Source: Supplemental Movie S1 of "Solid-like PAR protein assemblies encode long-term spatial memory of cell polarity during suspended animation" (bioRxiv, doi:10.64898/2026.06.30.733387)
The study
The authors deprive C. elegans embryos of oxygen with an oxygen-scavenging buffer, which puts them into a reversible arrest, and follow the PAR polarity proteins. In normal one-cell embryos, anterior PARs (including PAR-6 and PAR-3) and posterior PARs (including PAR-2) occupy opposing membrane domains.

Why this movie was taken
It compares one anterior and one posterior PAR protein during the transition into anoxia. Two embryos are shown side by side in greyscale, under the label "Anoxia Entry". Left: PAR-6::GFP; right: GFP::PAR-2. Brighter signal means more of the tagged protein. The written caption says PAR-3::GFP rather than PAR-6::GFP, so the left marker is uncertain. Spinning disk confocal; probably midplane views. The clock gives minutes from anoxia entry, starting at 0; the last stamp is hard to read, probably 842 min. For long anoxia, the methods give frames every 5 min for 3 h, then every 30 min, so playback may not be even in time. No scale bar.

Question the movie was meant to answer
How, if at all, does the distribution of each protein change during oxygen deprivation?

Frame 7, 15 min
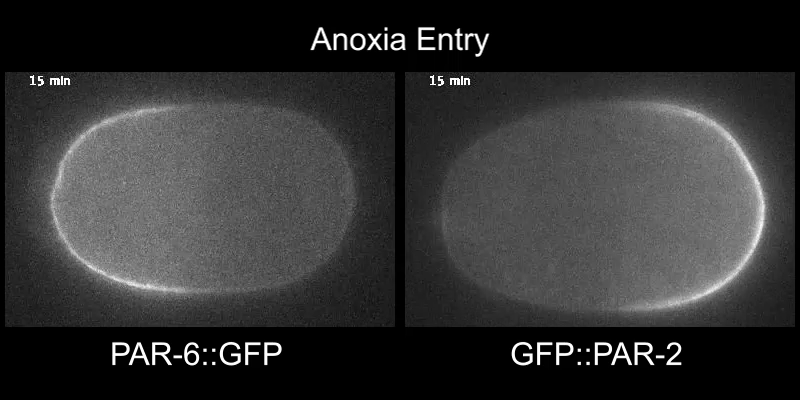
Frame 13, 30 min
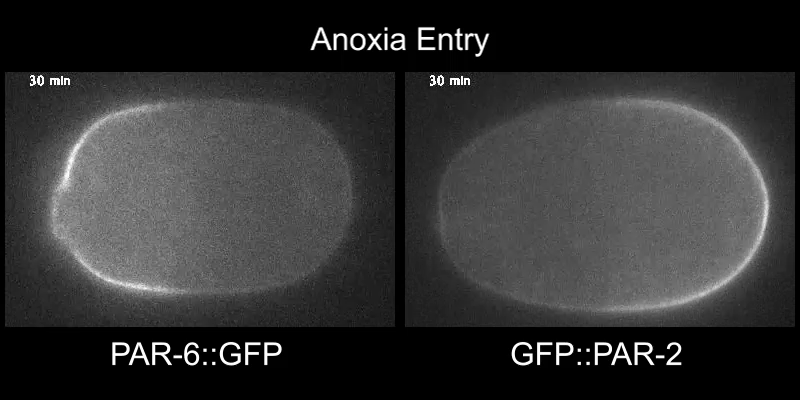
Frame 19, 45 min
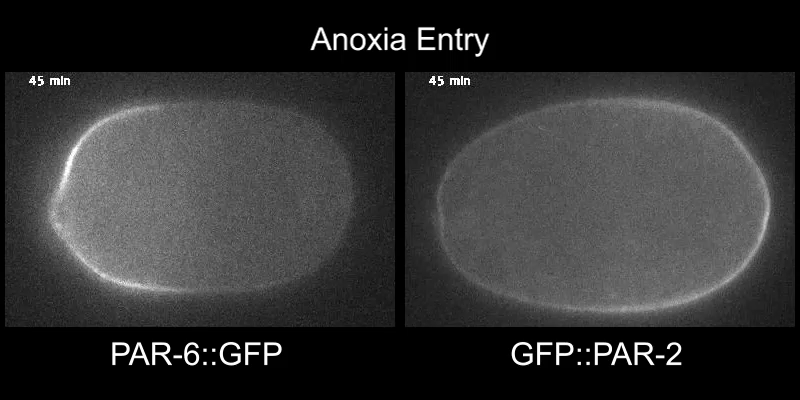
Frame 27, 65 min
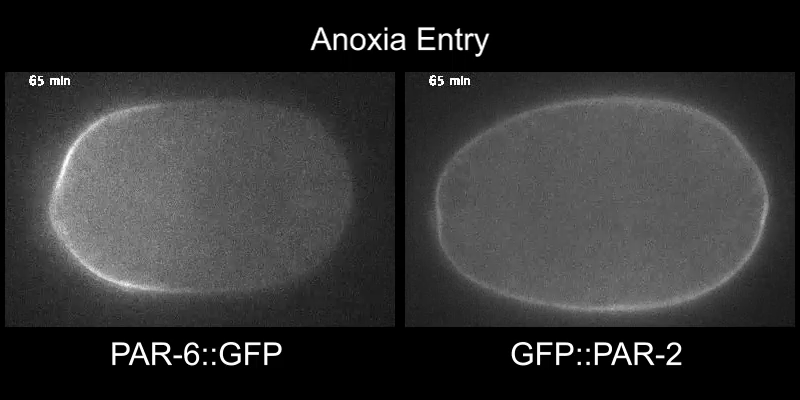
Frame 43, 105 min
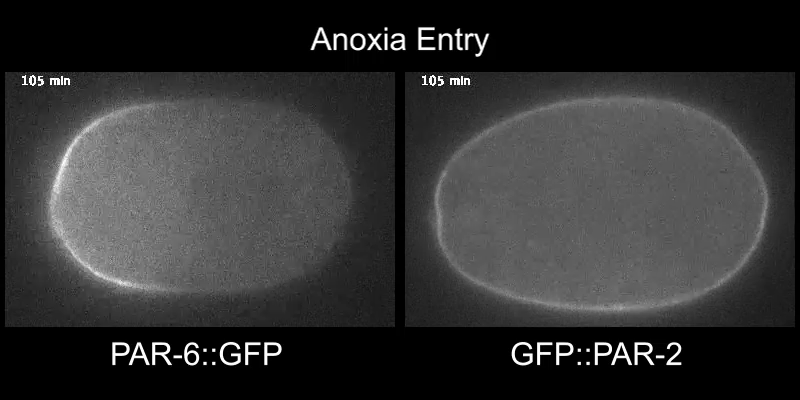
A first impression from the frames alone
The anterior PAR domain shrinks from its edge while PAR-2 spreads, so the two sides of the polarity circuit fail differently. Seen: PAR-2 becomes an even rim by about 105 min. Over the same period the anterior PAR never appears posteriorly, and its margin moves forward from just short of mid-cell to about a third of cell length. Established: the domains are normally held apart by phosphorylation, which needs ATP. If mutual exclusion simply failed, both proteins should spread. Inference: the anterior pool is held by something not quickly lost with ATP, such as oligomers, and its weakly clustered edge is released first. Alternatively, spreading PAR-2 or its partners erode the edge. A third possibility is that a graded domain fades uniformly, so its edge drops below detection and only seems to retreat.

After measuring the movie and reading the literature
PAR-6 domain shrinks from its edge in anoxia
In one oxygen-starved worm embryo the front-end polarity protein PAR-6 was lost first from the margin of its territory while the centre held, with partial repeats in two other embryos; the cause was not tested.

Three tests are missing. No embryo shows PAR-3 and PAR-6 together at midplane, no movie follows PAR-6 without PAR-2 or CDC-42, and only three PAR-6 embryos could be measured. The retreat is therefore seen, and its cause is not.

In a normal one-cell worm embryo, anterior and posterior PAR proteins exclude each other by phosphorylation. When oxygen runs out, PAR-2 spreads evenly. The first reader noticed that the anterior protein never spread but drew back.

In this movie that is right. From 15 to 145 minutes the half-maximum margin moved from about 47% to 34% of cell length on one flank and from 38% to 30% on the other. The centre stayed at or above its starting level while the margin fell to a quarter, so this is not a fading domain dropping below detection. Margin positions halve at 50-100 minutes while the anterior centre still brightens. A figure panel appears to show the same embryo as PAR-6.

Clear retreat on both flanks occurs in one of three PAR-6 embryos. In the PAR-6/PAR-2 embryo one flank narrows and the other barely does. On the cortex, PAR-6's texture edge begins beyond PAR-3's and ends close to it, but most of that shift falls in the first 12 minutes, when signal is weakest, and absolute margin texture rises. PAR-3's edge holds in two of three embryos, and moves forward slightly in the third. Cortical PAR-6 images in the paper do not obviously shrink by eye.

The most likely cause is that diffusing PAR-6 is lost from the membrane while PAR-6 held in PAR-3 clusters remains, at about even odds. The paper reports that change of pool. In normal embryos, removing CDC-42 favours clusters, shrinks the anterior domain and aligns it with PAR-3. The first reader's oligomer-held pool is thus supported by the paper; release of weak edge clusters and erosion by PAR-2 both remain possible. Margin loss goes on after PAR-2 has levelled out in the neighbouring embryo, which argues against erosion but does not exclude it.

Posterior proteins spreading while anterior ones persist is the paper's own main result. Its pole-to-pole index cannot register a moving margin, though its PAR-6 panels show one. Figures 3, 5, 6 and S4 were not opened, so a plot there cannot be excluded. What is left is a modest addition: a gradual PAR-6 margin retreat, clear in one embryo, of a kind already known from CDC-42 depletion.

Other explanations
1. Spreading PAR-2 or partners erode the edge: about 18%. For: similar timing. Against: S1 margin loss goes on after PAR-2 is even in the neighbouring embryo (0.22/0.38 at 105 to 0.14/0.18 at 182 min), though that is a different embryo and overall fading adds to it. The S5 PAR-2 profile cannot decide: its anterior baseline is negative (down to -24), and PAR-2 still looks posterior by eye at 110 min. The paper keeps PAR-3 asymmetry in par-2(RNAi) but that does not score PAR-6 edge position.

2. Marginal clusters weaken first, or clusters or cortex move forward: about 17%. For: core gain at constant total to 65 min; S2's PAR-3 edge moves forward 4-7 points. Against: PAR-3 edges hold in S3 and, after an early posterior shift, in S4; clusters are reported immobile within the first hour.

3. Uniform fade of a graded domain: about 3% for 15-145 min. Against: core maintained, profiles do not collapse under scaling, and a relative half-maximum moves. Whole-domain fading is seen after about 180 min.

4. Rolling, shape or focus: about 12%. In S1 both flanks move forward, whereas rolling a tilted planar boundary should move them oppositely. S5 is less safe: one flank moves (0.279 to 0.217), the other barely (0.362 to 0.333), and the traced perimeter varies from 754 to 834 px.

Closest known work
Nearest, opened by keyword passages: PMC5563072 (Rodriguez 2017). Same: PAR-6/PKC-3 shuttle between PAR-3 clusters and a diffusible CDC-42 pool; CDC-42 depletion raises clustering, moves the PKC-3 boundary forward, shrinks the anterior domain and couples it more closely to PAR-3. Different: steady-state genetics with oxygen and flows in late establishment phase. Contrast: PKC-3 inhibition alone enlarges the PKC-3 domain. Left as new: a gradual retreat of the PAR-6 margin during arrest, measured clearly in one embryo.

PMC11383301 (Lang): opened by keyword search, which returned one unrelated passage; the abstract says PAR-3 can form one-sided asymmetries without mutual antagonism, through oligomerization and positive feedback. No anoxia.

PMC9793311: abstract only. Par-3 and Cdc42 show negative cooperativity for the Par complex.

Four searches returned no report of anterior domain retreat in anoxia; weak evidence of absence.

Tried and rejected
A half-intensity outline followed the out-of-focus halo and was replaced by a gradient-following contour. A peak-plus-step fit with a free position drove weak membrane signal to zero, which would fake edge loss; its numbers were discarded for a fixed-band linear measure. In S3 the PAR-6 mean-profile edge is confounded by rising background and did not show steady retreat; the texture edge with bootstrap was used instead and gave only weak support. In S5, one flank's lateral PAR-6 signal fell from 38 to 15, but the other rose from 63 to 80 before falling to 46, and PAR-2 profiles had unreliable baselines.

Tests the claim needs and that could not be run: PAR-3 and PAR-6 at midplane in one embryo; PAR-6 margin with PAR-2 or CDC-42 removed; PAR-6 margins in the paper's other embryos (n = 8 in Fig. 1G, only one shown).

